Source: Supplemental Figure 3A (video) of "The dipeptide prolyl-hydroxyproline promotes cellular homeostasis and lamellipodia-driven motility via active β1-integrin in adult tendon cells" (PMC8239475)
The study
The authors give hydroxyproline-containing peptides from collagen, mainly the dipeptide prolyl-hydroxyproline (Pro-Hyp), to cultured adult mouse tendon cells and test the effects on growth, differentiation, matrix production and cell behaviour.

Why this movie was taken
It belongs to the time-lapse imaging of adult tenocytes, a cell line from mouse Achilles tendon carrying an Scx promoter-driven GFP. The view is a single greyscale panel in transmitted light (10x objective); no fluorescent marker is shown. Cells were kept without peptide for the first 4 h, then Pro-Hyp was added and imaging went on for another 11 h. The printed label reads "Untreated" in the first frame and "Pro-Hyp 500 µg/ml" in the last. One image was taken every 10 min for 15 h at 37 °C and 5% CO2; the clock runs from 00:00 to 15:00 (h:min). Scale bar 100 µm. The exact line used (p53- or p21-null background) is not stated for this movie.

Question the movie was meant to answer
Do the shape, the edges or the position of the tenocyte differ between the periods before and after the peptide is added, and if so, how and when?

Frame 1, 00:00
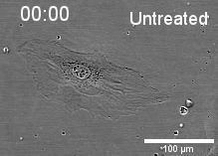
This is a single adult tendon fibroblast, a tenocyte, lying flat on the culture surface without the neighbours and aligned collagen that normally hold it in tendon. Such cells build and remodel the collagen matrix. Their shape reflects a balance: actin polymerisation pushes thin lamellae outward, while actomyosin bundles anchored at focal adhesions pull inward. Net movement requires one edge to advance while the opposite end detaches. Pro-Hyp is a fragment released when collagen is digested, so the experiment asks whether a product of matrix breakdown shifts that balance. The first 4 h without peptide give this cell its own baseline.

At present the cell is strongly adherent and widely spread, roughly 220 µm long and tapering at both ends. The oval nucleus contains several dense bodies, probably nucleoli, and granular organelles cluster around it. Streaks run along the long axis toward the tapered end near the rounded bodies, probably tensioned actin bundles, though no actin label confirms this. The margin on the far side of the nucleus from the clock is broad, faint and scalloped, suggesting thin lamella; the opposite margin is smoother and partly concave, as expected between anchored points. No single front dominates, and one frame cannot show which edges are moving.

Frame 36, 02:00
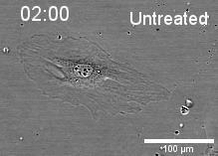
Without peptide, the tenocyte already remodels its edges substantially, but it reshapes around a nearly stationary centre instead of migrating. The margin nearer the clock is still concave at 00:20, then fills with thin lamella by 01:00, advancing about 20 µm at its deepest part. The new shoulder then broadens toward the tapered end near the rounded bodies. A short, high-contrast fold on this edge at 01:00 is probably a membrane ruffle, consistent with Rac/Arp2/3-driven actin polymerisation outpacing inward pull.

The opposite margin pulls in unevenly, by up to about 10 µm, leaving concave arcs between points that probably remain adherent. This weakens the earlier reading of the scalloped side as the likely protrusive lamella. Both cell ends hold their places and the nucleus shifts only a few micrometres, so the cell gains no clear net displacement. Paired ridges sharpen beside the nucleus from 01:20, perhaps tensioned bundles or cortical folds. Later edge movement must therefore exceed this baseline to implicate Pro-Hyp.

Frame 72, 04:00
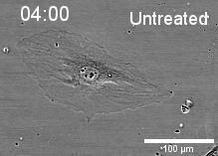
Still without peptide, the tenocyte extends thin lamella from both flanks while its two tapered ends stay in place. The flank nearer the clock advances roughly 10 µm, with the bulge at its crest already visible by 02:20. A small particle at that edge ends up inside the margin, staying nearly still until 03:00 and then moving inward about 12 µm in an hour. If it is stuck to the upper surface, this suggests retrograde flow of the actin cortex (about 0.2 µm/min), though internalisation is possible.

The opposite flank fills its concave arcs, leaving one short spike, probably an adhesion site. The previous interval's retraction there was therefore temporary. The nucleus moves about 10 µm toward the tapered end near the rounded bodies, and the paired ridges break into shorter streaks, suggesting internal tension is redistributing. Nuclear repositioning without clear translocation of both ends is not migration, so the pre-peptide baseline includes reversible edge cycling and nuclear drift.

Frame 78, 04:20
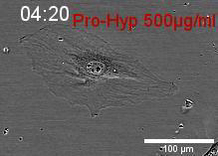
In the first minutes with Pro-Hyp (about 2.2 mM), the tenocyte stays spread and adherent, with no collapse, rounding or new front. The shared jump of cell and nearby debris by 04:10 is mostly a field shift, about 9 µm, not migration. Against that debris the nucleus moves only about 3 µm toward the tapered end, well within the baseline.

Small edge changes remain. The tapered end becomes a blunt lobe, probably by local lamella growth. The flank spike gains a broader triangular base, as if membrane is spreading around an adhesion or being held taut by it. At the opposite end of the cell, the margin pulls into a shallow concavity below its sharp corner, probably through contraction between adhesions.

Defocus at 04:10 hides when these began. Early peptide signalling is possible, but mechanical disturbance from the addition or ordinary edge cycling could explain them equally well, so no Pro-Hyp response is established yet.

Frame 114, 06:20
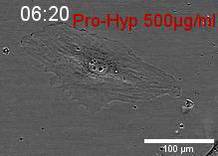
The tenocyte now detaches part of one flank, giving its first edge change clearly beyond the untreated baseline. The shallow concavity below the sharp corner deepens between 04:40 and 05:00, when the margin hangs as small arcs between pointed tethers, as expected when adhesions release one by one under actomyosin pull. By 05:20 it is a single smooth bay reaching roughly 30 µm inward of the earlier margin, against about 10 µm before peptide. Ridges between this margin and the nucleus fade meanwhile, perhaps because tension is released there. Lamella partly refills the bay by 05:40, but a notch remains at 06:20.

The flank nearer the clock creeps outward several micrometres with small ruffles. The particle inside it moves a further 28 µm or so toward the nucleus, about 0.24 µm/min, which supports retrograde cortical flow. The sharp corner, tapered end and nucleus stay nearly fixed, so this is lopsided remodelling, perhaps early polarisation, not yet migration.

The edge of a second cell already lies at the field corner, as it did before peptide, but nearly 90 µm beyond the tip and far from the bay, so contact cannot explain the release. The timing fits a Pro-Hyp effect, but one cell cannot exclude delayed mechanical disturbance or a rarer spontaneous retraction.

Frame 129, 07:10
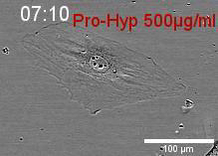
The tenocyte shifts from ragged edge cycling to a more angular shape, extending on one flank and its tapered end while withdrawing a projection nearer the opposite end. The projection bordering the old bay persists until 06:50, when a dark fold marks its tip, then pulls in about 10 µm by 07:10. This probably reflects adhesion release under actomyosin pull, and it means the remaining notch vanishes mostly by retraction of its neighbour, not by refilling.

Between the lowest vertex and the tapered end, lamella fills a concavity by roughly 9 µm, leaving a nearly straight margin, as expected of edge actin held taut between adhesions. The tapered end sharpens by 06:40 and gains about 8 µm. The particle moves another 9 µm or so toward the nucleus, about 0.2 µm/min, consistent with continuing retrograde flow.

The far end and nucleus barely move, so the cell elongates slightly without migrating. This strengthens the case for polarisation, but Pro-Hyp as its cause remains unproven.

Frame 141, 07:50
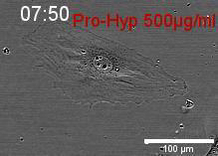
The tenocyte now releases its angular outline: it withdraws the lowest vertex while spreading lamella on both sides of it. The vertex holds until 07:20, then retreats steadily by roughly 8 µm, leaving a short spike where adhesion probably persists longest. The margin toward the tapered end, taut and nearly straight before, becomes convex and scalloped and advances about 4 µm. This fits the idea that the vertex anchored a tensioned edge, because losing the anchor would let local actin protrusion push that edge outward. On the other side, faint lamella extends about 10 µm beyond the old bay.

Ruffle-like folds gather around the tapered end from 07:30, and it broadens from a point into a blunt lobe without clearly advancing. The nucleus drifts about 5 µm toward it, within baseline. The particle stalls beside the perinuclear organelles, as expected if cortical flow slows near the cell body, though internalisation would also fit.

These reversals weaken my earlier case for polarisation: the cell is remodelling several edges, not migrating, and a Pro-Hyp effect remains unproven.

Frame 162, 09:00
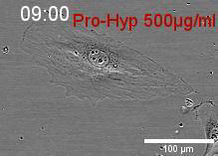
The tenocyte now stretches: its tapered end advances while its nucleus drifts the other way. The end narrows from a blunt lobe to a fine point by 08:20, then extends about 12 µm, mostly after 08:30, exceeding its earlier movements. The flank behind it straightens and draws in roughly 4 µm, as expected if tension rises between the tip and the persistent flank spike.

The nucleus moves about 8-9 µm, away from this tip and toward the clock-side flank, so cell body and leading edge are uncoupled. The perinuclear particle reverses and travels with the nucleus, keeping its distance. This favours internalisation or attachment to the cell body over continuing retrograde flow. At the far end, the sharp corner rounds into thin lamella, so both ends are protrusive and the cell lengthens without migrating.

The second cell, whose edge has occupied the field corner since the untreated period, now extends a broad, ruffled lamella toward the tip from about 08:10, with a visible gap still between them. Its approach may influence the tip through secreted cues or substrate strain, adding another explanation besides Pro-Hyp.

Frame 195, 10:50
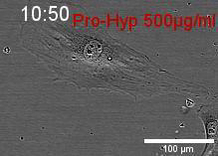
The tenocyte now elongates strongly while its nucleus turns within the cell body. The tapered end first rounds into a lobe by 09:50, then advances about 25 µm past the rounded bodies toward the field edge, its largest extension yet. The far end holds, so the cell lengthens rather than migrates.

The opposite flank gives way: its long-lived spike pulls in between 09:30 and 09:50, short spikes follow, and by 10:50 the margin has withdrawn 10 µm or more, leaving a new corner nearer the tip. Sequential adhesion release under actomyosin pull would explain this narrowing.

The nucleus shifts about 14 µm away from that flank, while its dense bodies turn roughly 90° clockwise. The nearby particle shares the shift but not the rotation, which refines my earlier note: it follows the cell body, not the nuclear surface. Unequal microtubule-motor or actin forces could supply the torque.

The neighbour's ruffling subsides, but contact at the field edge is unresolved, so neighbour and Pro-Hyp effects remain inseparable.

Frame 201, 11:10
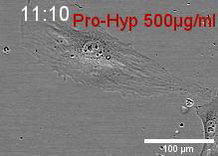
The tenocyte keeps narrowing while its nucleus spins faster inside a cell body that stays put. The dense nuclear bodies keep their relative arrangement and turn roughly 50-60° further clockwise in 20 min, against about 90° over the previous 110 min. The granules on either side of the nucleus barely move, so the nucleus turns relative to its surroundings, not with the whole cell. Motors pulling unequally on the nuclear envelope, or actin flow relaxing as adhesions release, could supply the torque.

The flank opposite the clock continues to withdraw. The corner that formed by 10:50 loses its point, the margin between it and the far end pulls in about 5-9 µm, and short spikes remain at 11:10, probably retraction fibres at lingering adhesions.

The far end holds, so this is still not migration. Toward the neighbour, the long streaks now fade into thin, ruffled membrane whose owner is unclear, leaving cell contact unresolved and a Pro-Hyp effect unproven.

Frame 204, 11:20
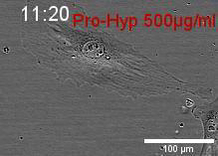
The tenocyte's nuclear rotation nearly stops. Its dense bodies keep both their arrangement and their orientation within a few degrees, after turning 50-60° in the previous 20 min. Torque on the nucleus therefore comes in bursts, as expected if motor or actin forces become briefly unbalanced and then even out. The sharper nuclear outline, probably from a small focus change, shows two dark granules overlapping the nuclear rim, so they are less clearly external references than I implied at 11:10.

The withdrawing flank also pauses. Its spikes give way to shallow scallops, and the margin between them regains about 3-5 µm, suggesting lamella is refilling around lingering adhesions. The flank nearer the clock gains a long, straight edge toward the tip, probably a taut cortical border or fold.

The neighbour's pointed corner becomes a rounded, ruffled lobe, but the membrane between the cells still has no clear owner. The far end holds, so reversible remodelling continues without migration.

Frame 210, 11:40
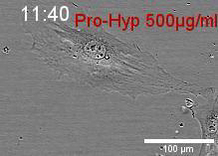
The tenocyte now begins to release its far end, the anchor that held through its long elongation. That margin barely moves until 11:30, then pulls in roughly 15 µm by 11:40, leaving a high-contrast concave edge between two corners. The delay followed by about 1.5 µm/min fits abrupt adhesion failure under actomyosin tension, though the lamella there was always faint and a thin remnant could persist.

The nucleus shifts only about 4 µm toward the tip, within baseline. Its dense bodies turn about 15° further clockwise by 11:30 and then stop, so the torque on the nucleus is weak and ends before the rear slips. The flank nearer the clock spreads several micrometres with dark, ruffle-like folds, while the opposite vertex sharpens into a single spike between concave arcs, probably an adhesion still under load.

With the tip extended earlier and the rear now yielding, this is the first sign of possible translocation, not yet sustained migration. The neighbour loses its ruffled lobe meanwhile, but contact remains unresolved, so neither contact nor Pro-Hyp can be assigned as cause.

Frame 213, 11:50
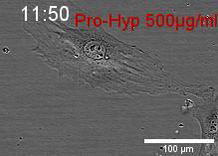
The tenocyte's far-end release slows sharply after its first slip: the end pulls in only a few micrometres more, against about 15 µm in the previous 10 min. Both corners stay in place. One sharpens into a spike and the margin from it toward the clock now runs almost straight, suggesting that the remaining adhesions have taken up the load. The rear has therefore yielded in part, not detached.

Tension instead shows along the flanks. The spike on the flank opposite the clock is gone and the margin there flattens, pulling in about 4 µm, as expected when an overloaded adhesion gives way. Nearer the far end, that flank draws into a stepped edge with a new short spike. The clock-side border looks taut, and the neck toward the neighbour narrows slightly.

The nucleus neither shifts nor turns, so the cell is still not translocating. The membranes at the neck and neighbour appear continuous, but overlap and true contact cannot be distinguished, so a Pro-Hyp effect stays unproven.

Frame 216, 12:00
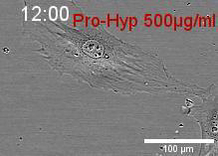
The tenocyte keeps shedding weak anchors near its far end without moving its body. On the flank opposite the clock, the short spike seen at 11:50 disappears and the step there smooths. The sharp rear corner on that side draws in about 5 µm, leaving two short dark fibres, probably retraction fibres at adhesions that still hold. Failure therefore passes to neighbouring sites, as expected when actomyosin load shifts onto fewer adhesions, though the margin here is faint and the focus has changed slightly.

Toward the neighbour, the clock-side border loses its dark folds, and a new dark edge forms where the body meets the neck. This makes a squarer shoulder, probably ruffling or local tension at that junction. The nucleus drifts only 2-3 µm, away from the tip, and does not turn, which weakens the hint of translocation at 11:40.

The neighbour's ruffled lobe becomes a narrow spike, but contact remains unresolved, and none of this is specific to Pro-Hyp.

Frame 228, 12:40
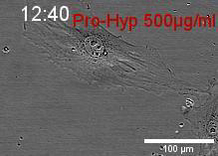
The tenocyte keeps yielding at one rear corner until 12:20, then recovers edge. The two dark fibres thicken and move inward with the withdrawing margin by roughly 11-15 µm, with apparently bare substrate outside them at 12:10. That fits retraction fibres being reeled in as their adhesions fail, while the outermost corner nearer the clock holds. The fibres are gone by 12:30, and by 12:40 thin lamella with long streaks spreads several micrometres beyond their last position. The rear margin is faint, but it appears to have re-spread, so the 11:40 release did not start translocation toward the tip.

The clock-side shoulder near the neck also protrudes. A sharp fold, probably a ruffle, appears there at 12:30, and by 12:40 a rounded lobe has advanced roughly 5-8 µm. The opposite flank draws in slightly.

The nucleus resumes clockwise rotation, about 25-30°, mostly between 12:10 and 12:30, while shifting only a few micrometres. The granule on its tip side does not circle with it, so torque again acts in bursts on the nucleus itself.

The neck persists, contact remains unresolved, and a Pro-Hyp effect is unproven.

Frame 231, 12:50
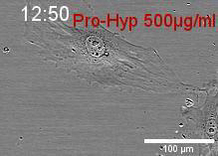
The tenocyte pulls its newly protruded shoulder taut. The rounded lobe of 12:40 has become a nearly straight margin running from a sharp, high-contrast corner to the neck, drawn in by only a few micrometres along its crest while the notch at the neck fills. Protrusion has probably paused there as actomyosin tension straightens the edge between two anchored points, so the advance looks like another short protrusion-tension cycle.

At the far end, a short bright streak sharpens near the outer corner, perhaps a fold or a fibre under load, but the corner stays in place. The nucleus neither turns nor shifts beyond about 2 µm, so the latest rotation burst has ended; its crisper rim probably reflects focus.

The neighbour's upward spike gives way to rounded membrane outlines reaching the neck. This makes contact more likely, but overlap is still possible, so its pull could help tighten this margin as readily as Pro-Hyp.

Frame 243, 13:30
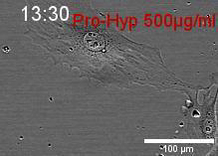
The tenocyte's nucleus makes its largest turn yet while the cell tightens around it. Its dense bodies keep roughly their arrangement and swing about 150-180° clockwise after 13:00, the largest going from the top of the nucleus to its bottom. The 12:50 stop was therefore only a pause. The adjacent granule does not circle, but shares the nucleus's 6-7 µm drift toward the clock-side flank, consistent with unequal motor or actin forces on the envelope itself.

A long dark fold marks the clock-side shoulder at 13:00 and is gone by 13:10. The shoulder then sits about 6 µm farther out, with a concave border running to the neck. The opposite flank becomes scalloped and draws in a few micrometres.

A smooth, continuous arc now joins the neck to the neighbour, making contact likelier. One rounded body there travels roughly 18 µm toward the neighbour's nucleus, probably carried by cortical flow if it is attached. The neighbour's far margin also enters view. Its pull could explain the tension, so Pro-Hyp's role remains unproven.

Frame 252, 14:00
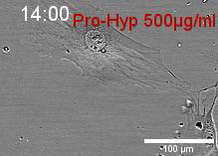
The neighbour now pulls its body away from the tenocyte, stretching the junction into strands. Its nucleus recedes roughly 12 µm and the rounded body about 17 µm at a fairly steady pace, so much of that body's travel probably reflects cell-body movement rather than cortical flow, as I proposed at 13:30. The gaps between strands lengthen from about 22 to 33 µm. The middle strand thins by 13:50 and breaks by 14:00, leaving a stub on the neighbour. The upper arc straightens into a taut cord, as expected of attachments under load. Firm contact is therefore likelier, though some strands may be retraction fibres anchored to the dish.

The tenocyte's tip does not follow. Its neck extends a small lobe toward the clock side, while the opposite flank tightens into a smoother ridge near the far end. The nucleus stays put, its dense bodies changing position each frame, so rotation probably continues, by an amount I cannot measure.

Pulling by the neighbour could explain this tension without Pro-Hyp.

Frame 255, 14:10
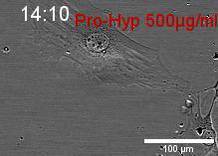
The neighbour keeps hauling its body away while the tenocyte stays anchored. The stub left by the broken middle strand has merged into the neighbour, probably by retraction. The remaining strands now meet its body in a single V-shaped gap about 38 µm deep, and the rounded body recedes another 8-9 µm, somewhat faster than over the previous half hour. Losing a strand may have eased resistance, although the upper arc and side strands still hold.

The tenocyte's tip does not follow, so any pull is borne mainly by its adhesions or by strands fixed to the dish. Its clock-side shoulder is less pointed and the dark border leading to the neck fades, perhaps through local relaxation. A focus change, evident from contrast inversion in the granules, could explain the fading.

The nucleus looks more oval and shifts about 3 µm toward the tip, within baseline. Its dense bodies look rearranged, but defocus prevents measuring rotation. The cell does not move toward the neighbour, yet its nucleus now lies more than 30 µm from where it was when peptide was added, displaced toward the clock-side flank. Slow sideways translocation has therefore built up from small steps, and nothing here separates Pro-Hyp from the neighbour's influence.

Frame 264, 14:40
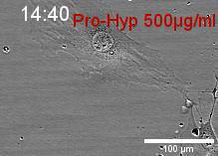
The junction thins, and the tenocyte's end narrows as its nucleus moves toward it. The neighbour's steady recession stops: the dark rounded body it has carried along drifts about 6 µm sideways, toward the tenocyte's side. The side strand looks beaded by 14:30 and is a faint oblique thread by 14:40, while the upper cord thins and lies level as its corner on the neighbour drops about 8 µm. Strand retraction or loss of load would fit.

The tenocyte's broad neck holds until 14:30, then tapers to a fine process that runs into the strands where the rounded body used to lie. The paired shapes still showing at that spot are only an imprint of background subtraction, because the body itself left with the neighbour after 13:00. They give no evidence of a fixed anchor, so the meeting point could be a dish adhesion or an attachment between the two cells.

The nucleus shifts about 7 µm tipward, mostly after 14:30, and its adjacent granule follows. A bright particle nearer the far end moves about 10 µm the other way, so the contents do not translocate together. The opposite flank probably draws in, but low contrast leaves its margin uncertain. Migration toward the tip and a specific Pro-Hyp effect remain unproven.

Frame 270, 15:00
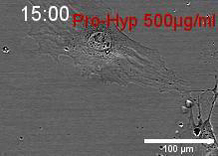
The tenocyte's link with its neighbour rearranges again, and the tipward nuclear drift reverses. The fine process seen at 14:40 is no longer distinct, and the cell's end now runs into a darker upper cord. The oblique strand is thick at 14:50, when it meets the tenocyte's end near the spot the rounded body once occupied, but by 15:00 its upper end lies roughly 20 µm away, near the cord. A thinner strand still ends near the old spot. Strand sliding or a new attachment could explain the switch, so none of these junction points is yet a proven lasting anchor.

The nucleus retreats about 4 µm with its granule. The bright particle moves outward, then back, suggesting shifting internal forces. Faint, jagged lamella still spreads at the far end.

Over the whole movie, the largest flank release, tip elongation and nuclear turning all follow Pro-Hyp. The nucleus ends about 38 µm from its start against the debris, mostly across the cell's long axis, so slow sideways translocation has occurred without front-to-rear migration. The neighbour's edge was in the field before peptide, but it stayed far from the flank that released, whereas later changes overlap with its approach. One cell cannot establish cause.

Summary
The tenocyte balances actin-driven lamella growth against actomyosin pull on adhesions; these molecular forces are inferred, not labelled. Before peptide (00:00-04:00), it cycles its flanks by 10-20 µm and its nucleus drifts about 9 µm, mainly toward the tapered end. After Pro-Hyp, one flank releases into a bay about 30 µm deep (04:40-05:20), then re-spreads. The tapered end elongates strongly by 10:50, the opposite flank sheds adhesions in sequence, and the far end partly releases at 11:40 and recovers after 12:20. The nucleus keeps its orientation within about 25° before peptide, turns slowly from about 09:00, then in bursts, most strongly at 13:00-13:30. A neighbour's edge occupies the field corner from the untreated period, sends lamella toward the tip from 08:10, and is joined to it by strands late on.

The endpoints correct my repeated reading of no migration. After allowing for the field shift at peptide addition, the nucleus ends about 38 µm from its start, while the clock-side flank advances and the opposite flank withdraws by roughly 25-40 µm each. Edge cycling therefore adds up to slow sideways translocation, about 2.5 µm/h.

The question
Partly. Shape and edges do differ: the flank bay at 04:40-05:20, tip elongation by 10:50 and narrow outline by 11:20 exceed the untreated changes. They appear at different delays, not as one switch. Position also changes. The nucleus moves about 36 µm in 11 h with peptide (3.3 µm/h) against about 9 µm in 4 h before (2.3 µm/h), and its direction turns from along the cell to across it, but a clear rise in migration rate is not established. The early bay is the best candidate for a Pro-Hyp response, because the neighbour is then nearly 90 µm beyond the tip and on the other side of the cell.

The companion movies help but do not settle it. A cell left untreated for 15 h, whose field jumps at the same time, forms no such bay, keeps its compact outline, and its nucleus moves only about 7 µm after 4 h without sustained turning. That weakens disturbance as the sole cause, although it is a smaller, rounder cell. A second cell given 500 µg/ml stays broad and many-pointed, with no sustained nuclear rotation and about 14 µm of nuclear movement, so this cell's behaviour is not a uniform response. Causation is unresolved.

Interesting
First, the nucleus turns relative to nearby granules in bursts (10:30-11:10, roughly 95° clockwise; 13:00-13:30, roughly 150°). Dynein or perinuclear actin may exert unbalanced torque. I am confident of the rotation up to 13:30, cannot measure it afterwards, and am unsure of mechanism. Image labelled chromatin and centrosomes at one-minute intervals, with dynein inhibition or LINC-complex disruption.

Second, the tenocyte translocates largely across its long axis. Lateral flank protrusion may outcompete its anchored ends, unlike classical front-rear migration. I am confident of displacement, moderately of the mechanism. Track paxillin and Rac activity in many cells, with vehicle controls.

Third, the neighbour's withdrawal stretches strands toward the tenocyte's tip (13:40-14:00), and one upper cord persists at 15:00. The neighbour also picks up and carries off a rounded body that had lain still for 13 h, so it exerts real pull on attached objects. The strands could transmit force between cells, or be retraction fibres stuck to the dish. Physical linkage is likely, force transfer uncertain. Differently labelled membranes, cadherin imaging, traction microscopy and laser cutting would distinguish these.

